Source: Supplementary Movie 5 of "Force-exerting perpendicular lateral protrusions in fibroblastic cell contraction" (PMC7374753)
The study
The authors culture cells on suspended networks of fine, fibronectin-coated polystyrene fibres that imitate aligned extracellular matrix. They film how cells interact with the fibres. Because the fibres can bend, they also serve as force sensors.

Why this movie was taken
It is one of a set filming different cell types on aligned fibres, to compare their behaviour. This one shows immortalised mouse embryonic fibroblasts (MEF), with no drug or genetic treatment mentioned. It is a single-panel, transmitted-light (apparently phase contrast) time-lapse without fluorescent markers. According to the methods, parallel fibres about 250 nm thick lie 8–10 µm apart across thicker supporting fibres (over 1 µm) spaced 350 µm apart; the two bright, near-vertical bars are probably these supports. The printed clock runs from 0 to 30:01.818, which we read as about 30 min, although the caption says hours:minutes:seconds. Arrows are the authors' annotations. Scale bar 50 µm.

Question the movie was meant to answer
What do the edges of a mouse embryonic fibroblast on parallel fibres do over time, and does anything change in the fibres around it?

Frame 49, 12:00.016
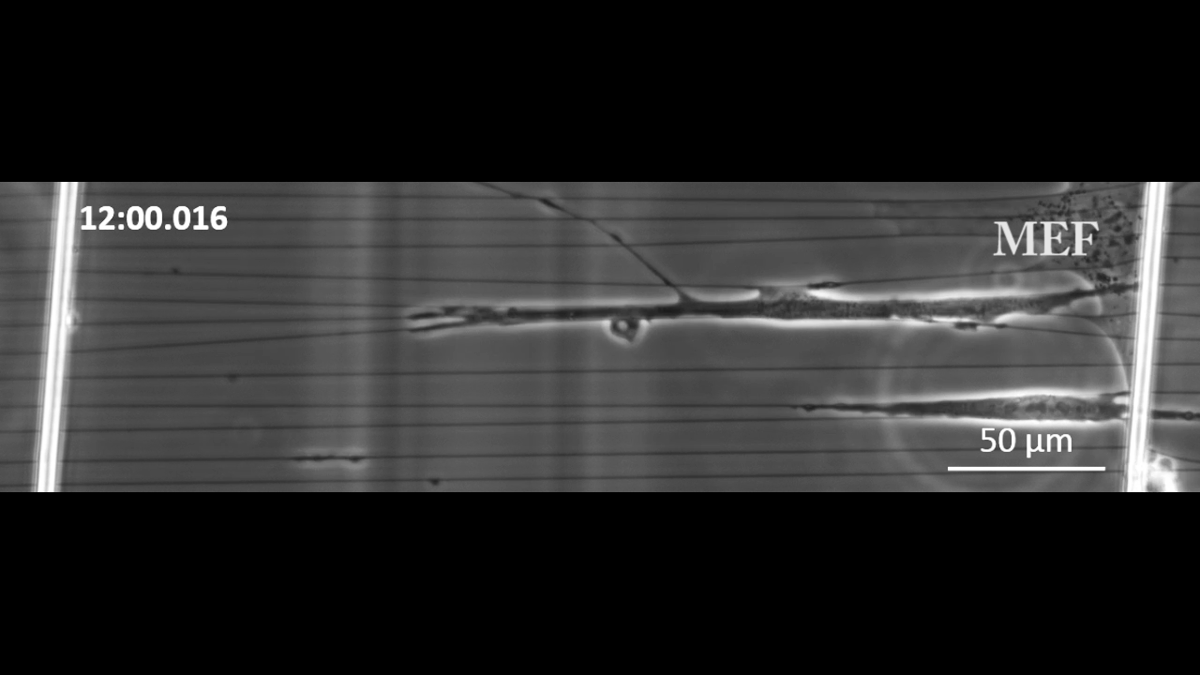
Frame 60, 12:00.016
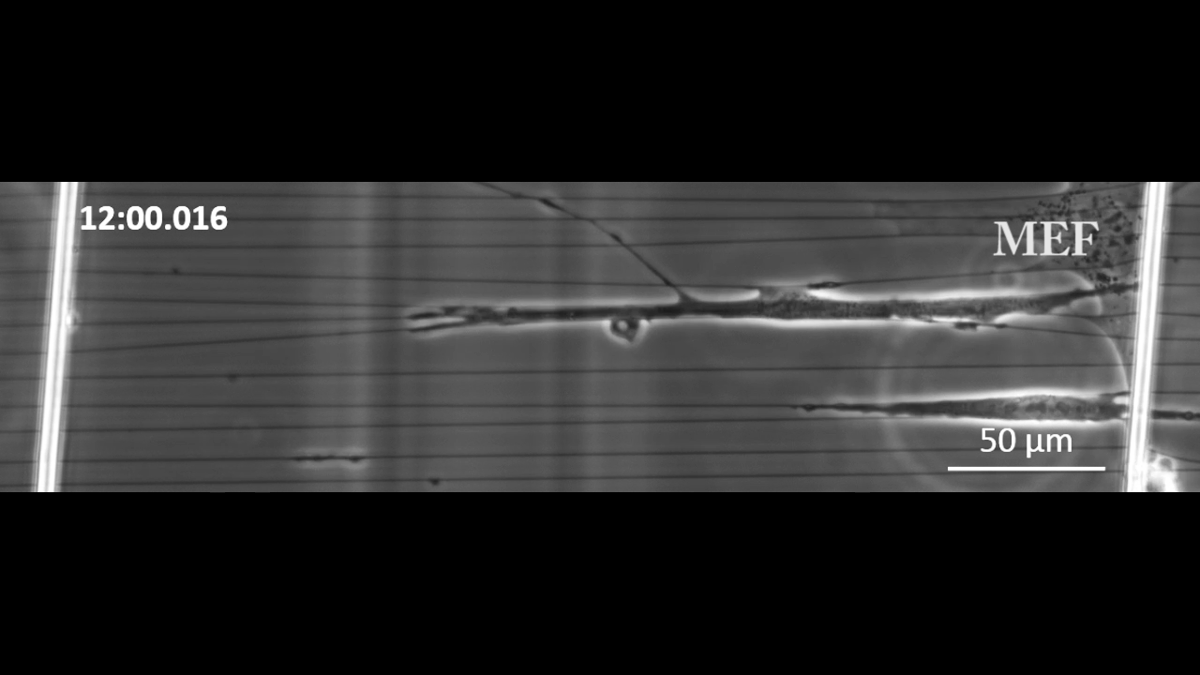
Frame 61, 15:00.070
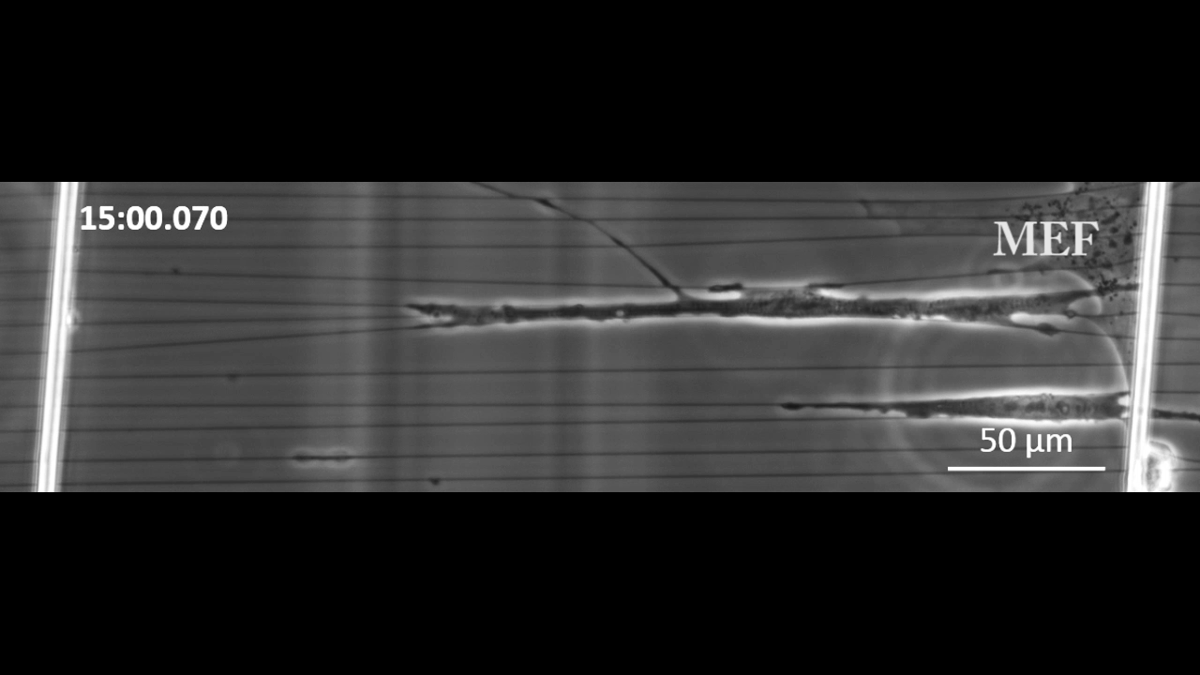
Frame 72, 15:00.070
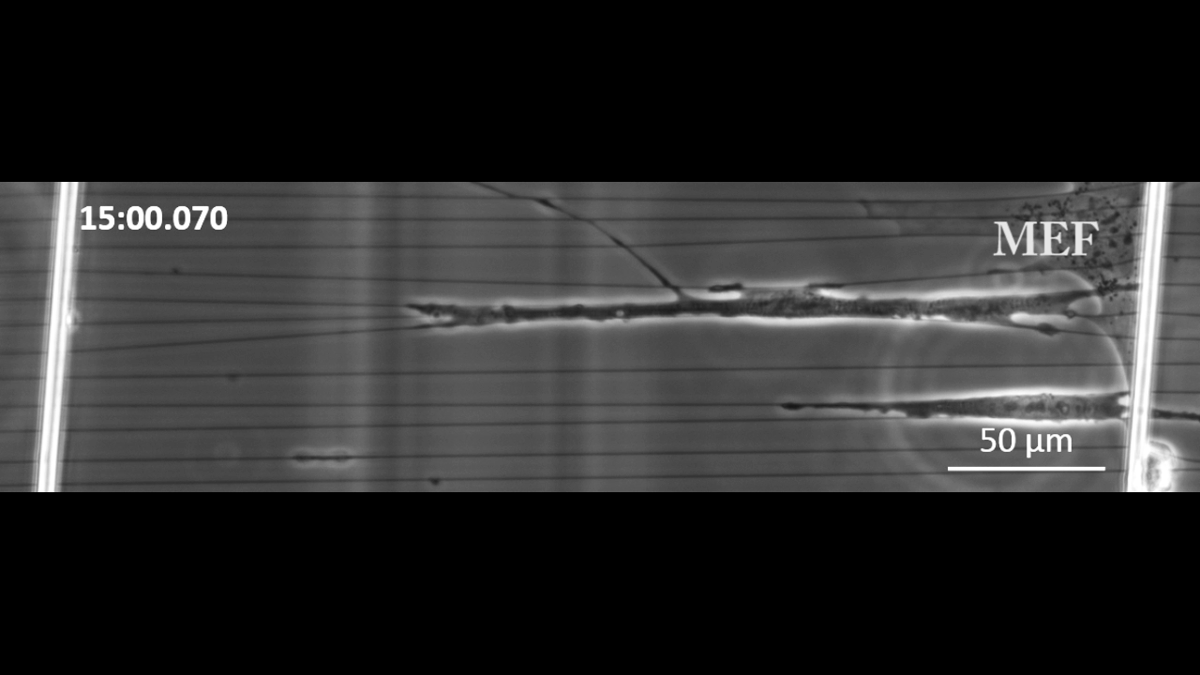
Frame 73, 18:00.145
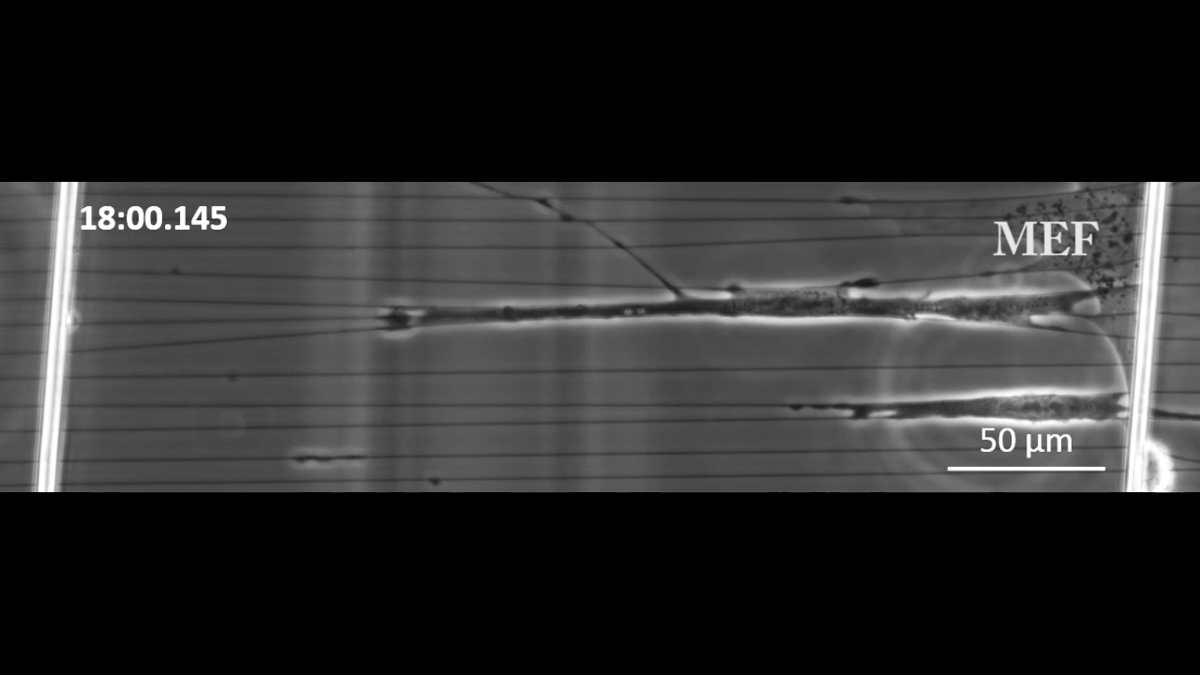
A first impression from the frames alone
A ring-like refractile body gives way to phase-bright spots that travel toward the thick cell body: possible macropinocytosis or engulfment. At 12 min a refractile body about 12 µm wide, with a dark centre and bright rim, sits on the flank. At 15 min it is gone and a bright spot lies inside the cell at nearly the same place. From 18 min a pair of bright spots is seen progressively closer to the strand's base, reaching it by 27-30 min. By eye the total shift is about 20-25 µm, against the direction of far-tip advance. Macropinosomes are known to arise from ruffles or cups that close within minutes, to look bright in phase contrast and to move inward. The sequence fits a cup closing and its vesicles being carried inward, which would be large uptake by a cell stretched on thin fibres. The three-minute interval leaves closure unseen, and the identity of the spots between time points is assumed.

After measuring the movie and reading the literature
Ruffle on stretched fibroblast possibly swallows fluid droplets
In one fibroblast stretched along thin fibres, a rounded flap on its side disappears within three minutes and bright spots about 2 µm wide are then seen inside the cell near that place and farther along toward the thick cell body, which resembles ordinary fluid swallowing (macropinocytosis) but was not tested with a tracer.

First, what is missing. Whether a cell swallowed fluid needs a fluid tracer, a membrane label and frames seconds apart. This movie has none, and I found no repeat in the five other movies opened (0 of 5). Everything below rests on one event in one cell.

Fibroblasts raise thin actin sheets, called ruffles. Some fold away; some close like a drawstring bag and trap medium in a vesicle, a process named macropinocytosis.

The movie has eleven real images, three minutes apart, with negligible drift. At 12 minutes a body about 8 µm wide and 6 µm deep stands on the lower flank; it is absent at 9 and 15 minutes. The first reader described a dark centre and bright rim. The pixels show the reverse: a dark, pointed flap enclosing a bright round lumen about 2.6 µm across, with an ordinary phase halo outside. At 15 minutes one bright 2 µm spot lies inside the process, about 3 µm from where the lumen was. From 18 minutes two spots are visible, successively nearer the thick body. If they are the same objects, the trailing one covers 19-20 µm in 15 minutes. A profile along the process gives no peak at 5 of 5 earlier times and one on the track at 6 of 6 later times.

Several measurements weigh against certainty. The profile separates only one spot of each pair, so the pair is read by eye. Three of the six peaks barely pass threshold. Brightness falls and rises again. One spot becomes two without explanation. A weaker bright spot lies elsewhere in the process earlier.

My reading, at about 60%, is a ruffle closing into one or two macropinosomes that move inward. The lumen inside the flap is the strongest link; sealing, fluid content, identity and mechanism are untested. Passing vacuoles or droplets are the main rival (20%). Gaps between cell and fibre are less likely, because those seen here are long slits at the edge.

The other movies were mostly viewed as sampled frames; Movie 7's bright vacuoles move with the cell body.

The paper describes ruffles as the source of twines, and Supplementary Fig. 2 shows rounded, actin-positive flank ruffles. Supplementary Fig. 1 shows this cell only at the earlier twine event. The passages searched do not mention uptake; Figs 3-6 were not opened. Elsewhere the sequence is well known: PMC4689489 reports circular ruffles closing into phase-bright vesicles that move toward the nucleus in mouse fibroblasts. Only the fibre setting and long thin path are left as new, and searches found no report of it.

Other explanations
(1) Ruffle folded away without uptake and the spots are pre-existing or newly in-focus vacuoles or lipid droplets, about 20%. For: weak spot near x=575 earlier, dark ring-like vesicles in the process, one spot becoming two, brightness changes. Against: first appearance close to the flap in place and time; brighter than the earlier spot. Focus of individual spots was not tested.
(2) Gaps between cell and fibres, about 10%. For: bright slits beside the fibre at 3-9 min. Against: those are long and at the edge; the spots are round, enclosed and change position by 20 µm.
(3) Bleb retraction, or debris attaching and floating off, about 7%. For: rounded outline, gone in one interval; rounded refractile bodies in another movie. Against: inner lumen and pointed tip resemble the rounded ruffles of Supplementary Fig. 2.
(4) Engulfment of a solid particle, about 3%: none is seen approaching.
Drift and repeated frames were checked and do not explain it.

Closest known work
Nearest: PMC4689489 (opened, passages): phase-contrast movies of PDGF-stimulated mouse fibroblasts; irregular ruffle, curved ruffle, cup, closure, phase-bright macropinosome, migration toward nucleus; macropinosomes 0.2-5 µm. Same cell kind, optics, sequence and size. Differs: culture dish, growth factor, 10 s frames, formation followed directly. What is left as new: only the setting, a cell stretched on suspended fibres, and the roughly 20 µm path along a thin process, in 1 event.
PMC8236918 (opened, passages): ruffles folding into macropinosomes, dextran-confirmed, cups 0.4-2.9 µm; labelled cells of other kinds.
PMC10497540 (opened, passages): ruffles coiling on suspended fibres; the passages returned did not mention macropinosomes.
PMC8355319 (opened, passages): ruffle collisions make macropinosomes, macrophages.
PMC5481797 (search abstract only): circular dorsal ruffles as precursors of macropinocytosis.
Searches on suspended fibres found no direct report, open PMC titles and abstracts only.

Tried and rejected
A 2D blob detector with an enclosing-ring criterion missed plainly visible spots because their rings overlap the neighbour or the halo; its negatives were discarded. The along-axis profile recovers a spot at 6 of 6 times but resolves only one of each pair. Automatic positions of the second spot at 18 and 21 min slid onto the halo; by-eye positions from a check are used. Automatic strand-base tracking jumped at 27 min (and at 24 and 30 min at the other row) and is used only up to 24 min at y=296. The Movie 7 kymograph shows vacuoles moving with the body and is not counted as a repeat. Drift and repeated frames rejected.

